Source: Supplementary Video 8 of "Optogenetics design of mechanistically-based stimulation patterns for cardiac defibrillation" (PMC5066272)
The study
The authors built a macroscope that maps electrical activity in whole, isolated, perfused mouse hearts while a scanned blue laser stimulates chosen places on the surface. Heart muscle cells express the light-gated channel ChR2 (H134R, fused to tdTomato), which depolarises cells when lit at 473 nm. Contraction is blocked with blebbistatin.

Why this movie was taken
It belongs to a set of four comparing light patterns (single point, single line, three lines, whole left ventricle) before any treatment of arrhythmia. From the file order this should be the three-line ("triple-barrier") pattern; the caption does not say so. The heart is stained with the red-shifted voltage dye di-4-ANBDQPQ. Colour shows fluorescence change (ΔF/F0): cyan is baseline, red is electrical activation. Single panel, no temporal or spatial averaging. One frame per 0.5 ms, clock printed, 0 to 74.5 ms. About 0.1 mm per pixel, so the field is about 10 mm wide. The moment of the light pulse is not marked.

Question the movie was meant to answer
Where and when does the heart surface become electrically activated with this light pattern, and how does activity change over time?

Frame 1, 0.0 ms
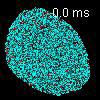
The ventricular muscle of this isolated, perfused mouse heart is electrically at rest, held near its negative diastolic potential by the cardiomyocytes' inward-rectifier potassium channels. The voltage dye reads baseline over the whole visible surface, and the scattered high readings are isolated pixels with no coherent patch or front, as expected from unaveraged recording noise rather than from coupled cells firing.

In such a heart, sodium channels drive each myocyte's upstroke within about a millisecond, and gap junctions pass current to neighbours, faster along the fibres than across them. Normally the His-Purkinje network delivers the impulse to many ventricular sites almost together. Here ChR2 offers another entry: blue light opens this cation channel, and the inward current can bring lit myocytes to sodium-channel threshold. Blebbistatin uncouples excitation from contraction, so voltage can be followed without the wall moving.

The experiment probes how the geometry of light shapes activation. If the pattern is indeed three lines, each should act as a line source, leaving only narrow strips for conduction to fill, so the surface should activate sooner than from one point. Nothing yet shows where the lines lie or whether the pulse has begun; any ChR2 current flowing now has produced no detectable depolarisation.

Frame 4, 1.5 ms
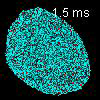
Nearly all the ventricular surface stays at rest through 1.5 ms. High dye readings keep moving between unrelated single pixels, and no line or front is visible. The one candidate exception is near the lower-right end of the heart: averaged over about a millimetre, the muscle there reads slightly above rest at both 1.0 and 1.5 ms, the strongest local rise on the surface. It is only just outside the noise, so it is at most the foot of an event.

This quiet interval does rule something out. In other mouse hearts, ventricular waves travel at roughly 0.5 mm per ms, so a site that fired at the start should by now have recruited a patch several pixels across through its gap junctions. No region has clearly begun a spreading action potential. Either the light has not arrived, or ChR2 current is still charging the myocyte membranes below sodium-channel threshold, slowed by current leaking into resting neighbours. Slow subthreshold charging would be mostly lost in unaveraged noise, so the movie cannot yet separate the two.

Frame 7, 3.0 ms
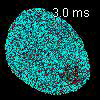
A local region of ventricular muscle near the lower-right end of the heart, probably toward the apex, is starting to depolarise. The dye has left baseline across one patch that persists in the same place from 2.0 to 3.0 ms and grows from about 1.2 to 1.7 mm wide, while high pixels elsewhere keep flickering. It lies where a slight rise was already present at 1.0 to 1.5 ms, so local depolarisation probably began then.

The patch still mixes intermediate and high readings, so its signal is probably only partway up. Each pixel pools light from many myocytes at several depths, so an upstroke lasting about a millisecond in one cell looks slower when cells fire in sequence. The patch's edge is only beginning to advance, so growing signal and true spread are hard to separate.

One rounded focus does not look like three line sources, although lit lines need not reach threshold together. It could be ChR2-driven firing where light reached threshold first, or a Purkinje-delivered natural beat breaking through from within the wall; spread from here should help separate them.

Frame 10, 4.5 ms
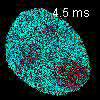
Activation is now spreading through the ventricular wall and has begun at a second site. The patch near the presumed apex has widened from about 1.7 to 3 mm and filled with higher dye readings, as more myocytes under each pixel complete their sodium-driven upstroke. Its edges advanced roughly 0.4 to 0.5 mm per ms, though noise blurs them, which fits recruitment of neighbours through gap junctions.

Nearly 5 mm away, a weaker patch of muscle near the lower-left flank has persisted and strengthened since about 3.5 to 4.0 ms. Resting tissue still separates the two, so the surface wave cannot have crossed to reach it. A fainter cluster toward the upper middle is not yet secure.

Separate, staggered foci have two good explanations. In natural beats of other mouse hearts, Purkinje fibres usually bring the left ventricular surface to activation first at the apex, and less often higher on the free wall (PMC7957598), so an apical start fits. Lit lines would also give separate foci if each reached ChR2 threshold first at its best-lit or thinnest stretch. Neither is favoured yet; no line is visible.

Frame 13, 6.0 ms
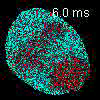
The ventricular surface is now being activated from three places. The upper-middle cluster that was insecure at 4.5 ms has persisted and strengthened, making it a third site. The apical patch has grown to about 3.7 mm, its edge toward the middle of the heart advancing roughly 0.3 to 0.5 mm per ms, still consistent with gap-junction conduction.

Between the left-flank and upper-middle sites, about 3.7 mm apart, intermediate readings now form a loose band across the heart, while muscle at the base and along the upper-right flank stays at rest. The middle of the band lags both its ends, so it is probably being filled from two foci rather than firing all at once as an evenly lit line would. These areas remain patchier than the apex, as when a wave rises from deeper in the wall toward the epicardium.

Three foci could be Purkinje breakthroughs, but they also match three lit lines that each reach ChR2 threshold at one place first. Companion recordings with what looks like the same heart in the same position start elsewhere: one from a single mid-ventricular focus, another from the lower-left edge. Sinus beats should repeat their route in one heart, so this favours light here without proving it.

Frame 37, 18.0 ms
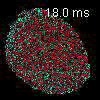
The ventricular muscle has fired across nearly its whole visible surface and is now starting to repolarise. By about 7 ms the left-flank and upper-middle waves had merged into a band across the heart, and by about 7.5 ms this band had joined the apical wave. Where such fronts meet they stop, because the muscle behind each is refractory. A strip of the lower margin filled by about 9.5 ms, and the basal upper-left margin and upper-right flank, farthest from all three sites, came last at about 10 to 12 ms.

Coverage took about 10 ms from the first patch; at 0.4 to 0.5 mm per ms, the apical wave alone would need 15 to 19 ms to reach the opposite margin, nearly 8 mm away. Several sources therefore shared the work, as intended for a multi-line pattern, but Purkinje delivery could also do this.

The signal peaks near 13 ms. By 18.0 ms baseline-like readings are mixed back in widely and the signal has fallen by roughly a fifth. In other mouse hearts, fast potassium currents (Ito and IKur) shorten the plateau this way. The left side looks furthest recovered, but its signal was also weaker at the peak, so this is not evidence that it repolarises first.

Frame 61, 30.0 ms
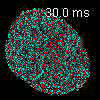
The ventricular muscle is repolarising across its whole visible surface. High dye readings dominated at 18.0 ms, were fewer than baseline ones at 24 ms, and by 30.0 ms are a clear minority; relative to the peak, about half the signal remains at 24 ms and a little over a third at 30.0 ms. The decline has no sharp edge, as expected when each myocyte's potassium currents outweigh its fading inward currents; unlike the upstroke, recovery is not a regenerative wave passed from cell to cell.

No order of recovery can be read. The left side shows fewer high readings and a residue lingers near the middle at 30.0 ms, but these areas already differed in signal strength at the peak, and scaled to their own peaks they decline together. Most regions reach half-recovery between about 22 and 30 ms, without following the order in which they fired. Muscle near the apex, which fired first, therefore probably stays depolarised longer (near 20 ms or more to half-recovery) than the late upper-right flank (about 13 ms). Electrotonic current through gap junctions, which pulls neighbours toward the same voltage, could cause this.

No new front appears, so nothing suggests re-entry or a second beat. This phase does not distinguish a light-driven from a Purkinje-driven start.

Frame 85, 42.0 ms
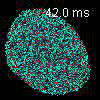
The ventricular muscle is in the late, slow part of repolarisation and is now close to rest. High dye readings thin out further from 30.0 to 36.0 to 42.0 ms. The residue near the middle has dispersed into scattered pixels, and brief clusters in between do not persist. Comparing frames 6 ms apart is safest here, because compression softens those between them.

In mouse myocytes, fast potassium currents do most of the early repolarisation. The inward-rectifier current then finishes it, opposed by inward sodium-calcium exchange as calcium is cleared, which probably explains this gradual tail. A small remaining depolarisation would be hidden in the noise.

No line-shaped region stays depolarised, which argues against strong, sustained ChR2 current at this stage, though a brief earlier pulse remains possible. No new front appears either. Sodium channels are probably recovering from inactivation as the membrane repolarises, so excitability should be returning, but nothing is re-exciting the tissue.

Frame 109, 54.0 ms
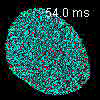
The ventricular muscle has repolarised nearly to its resting potential. High dye readings thin out again from 42.0 to 48.0 to 54.0 ms, and those left are mostly single, scattered pixels. The change is smaller than in earlier intervals, as expected once most potassium-driven recovery is done and inward-rectifier channels are settling the membrane near rest. About 50 ms have passed since the first patch fired, in line with near-complete action potentials in other isolated mouse hearts.

A few high pixels lie close together just below the middle of the heart at 54.0 ms. They cover well under 1 mm with no traceable growth beforehand, so I treat them as noise unless they persist.

No new front appears although the tissue is probably excitable again. That fits a single beat, but not its origin: spontaneous beats in isolated mouse hearts usually come more than 100 ms apart, so this silence would follow either a natural or a light-driven beat.

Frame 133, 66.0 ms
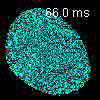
The ventricular muscle is now essentially back at its resting potential. High dye readings are several times sparser at 60.0 and 66.0 ms than at 54.0 ms, and the average signal has fallen from roughly a tenth of its peak to a few per cent, so the last of the repolarisation tail is nearly spent. The close group just below the middle at 54.0 ms did not persist, which supports reading it as noise. A few loose high pixels toward the apex at 66.0 ms have no clear, growing precursor; the jump in contrast since 65.0 ms is probably compression.

Inward-rectifier potassium current is probably holding the myocytes at rest while SERCA and sodium-calcium exchange finish clearing calcium, which voltage dye cannot show. In other isolated ChR2 mouse hearts, induced ventricular arrhythmias ran at 15 to 30 Hz, a return every 33 to 67 ms (PMC8787046). About 64 ms after the first patch fired, no front has come back, which increasingly favours one completed beat over re-entry.

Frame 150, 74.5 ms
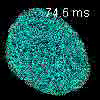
The ventricular muscle stays at its resting potential to the end of the recording, with no second activation. Comparing 66.0 with 72.0 ms, the most similarly compressed frames, high dye readings are about as sparse or slightly sparser; the dimmer look of the frames between, and at 74.5 ms, is mostly compression. Small groups of high pixels below the middle and toward the apex at 72.0 ms neither grow nor spread over the next 2.5 ms, whereas the real apical patch at 2.0 to 4.5 ms did both.

The muscle has therefore completed one cycle: staggered firing at three sites, near-complete coverage by about 12 ms, then gradual repolarisation over some 40 to 50 ms. Inward-rectifier current probably holds it at rest now, with most sodium channels available again. The movie ends about 72 ms after the first patch, so a slower circuit remains possible, though nothing here suggests one. Three foci, and different starting sites in companion recordings apparently of the same heart, make a light-driven beat the likelier origin, but this recording alone does not prove it.

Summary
The ventricular myocytes of this perfused heart rest on inward-rectifier potassium current, fire through sodium channels and pass current to neighbours through gap junctions. The impulse can enter through ChR2 or the Purkinje network. The surface was at rest at 0 ms. A patch near the presumed apex was faintly above rest by 1.0 to 1.5 ms and distinct by 2 to 3 ms. A second site on the left flank appeared at about 4 ms, and a third in the upper middle was secure by 6 ms. The latter two merged into a band across the heart by about 7 ms and joined the apical wave by about 7.5 ms. Along the apical edge the front moved at about 0.5 mm per ms. The basal margin and upper-right flank fired last, at about 10 to 12 ms. The signal peaked near 13 ms, was about half recovered at 24 ms, and by 54 ms the muscle was near rest. In other mouse hearts, fast potassium currents dominate early repolarisation. No second activation followed before 74.5 ms, leaving one completed cycle.

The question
The movie answers where and when well, and the role of light only partly. It shows clearly that the heart went from rest (0 ms) through firing at three sites (3.0 to 6.0 ms) to near-complete activation (12.0 ms), then repolarised gradually (18.0 to 54.0 ms) and stayed quiet (to 74.5 ms). Activation began near the apex, then on the left flank and in the upper middle; the base and upper-right flank came last. No three lines appear and the pulse is unmarked. Light is nevertheless the likelier cause: two companion recordings with a matching heart outline start from a single mid-ventricular focus and from the lower-left edge, whereas sinus beats should repeat one route. A Purkinje-delivered beat still fits this recording alone, because other mouse left ventricles usually activate first at the apex (PMC7957598). Noise and compression limit exact local times, and no repolarisation order can be read.

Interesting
1. Muscle fired first at three separate sites. The left-flank focus arose across resting tissue (4.5 ms), and the band between it and the upper-middle focus filled from its ends. Three lines each reaching ChR2 threshold at one place, or Purkinje breakthroughs, could do this. I am confident of three sites and only moderately of light as the cause. A light-off control, a simultaneous ECG and pulse marker, or chemical ablation of subendocardial Purkinje fibres would test it.

2. Regions fired up to 8 ms apart but repolarised at similar times, so the early apex seems to stay depolarised longer than the late upper-right flank (near 20 ms or more against about 13 ms to half-recovery). Electrotonic coupling, regional Ito or IKur differences, or residual ChR2 current could explain it. Confidence is low to moderate, because weak signals at the margins distort duration. Averaged beats would give local action potential durations; pacing from the opposite side or partial 4-aminopyridine block would separate timing from channels.

3. Multiple sources shortened activation. The surface filled in about 10 ms, whereas the apical wave alone, at 0.4 to 0.5 mm per ms, would need 15 to 19 ms to reach the opposite margin. Confidence in the shortening is fairly high, but the benefit of lines over points is untested here. Comparing point, one-line and three-line light in one heart, with marked pulses, would measure it.

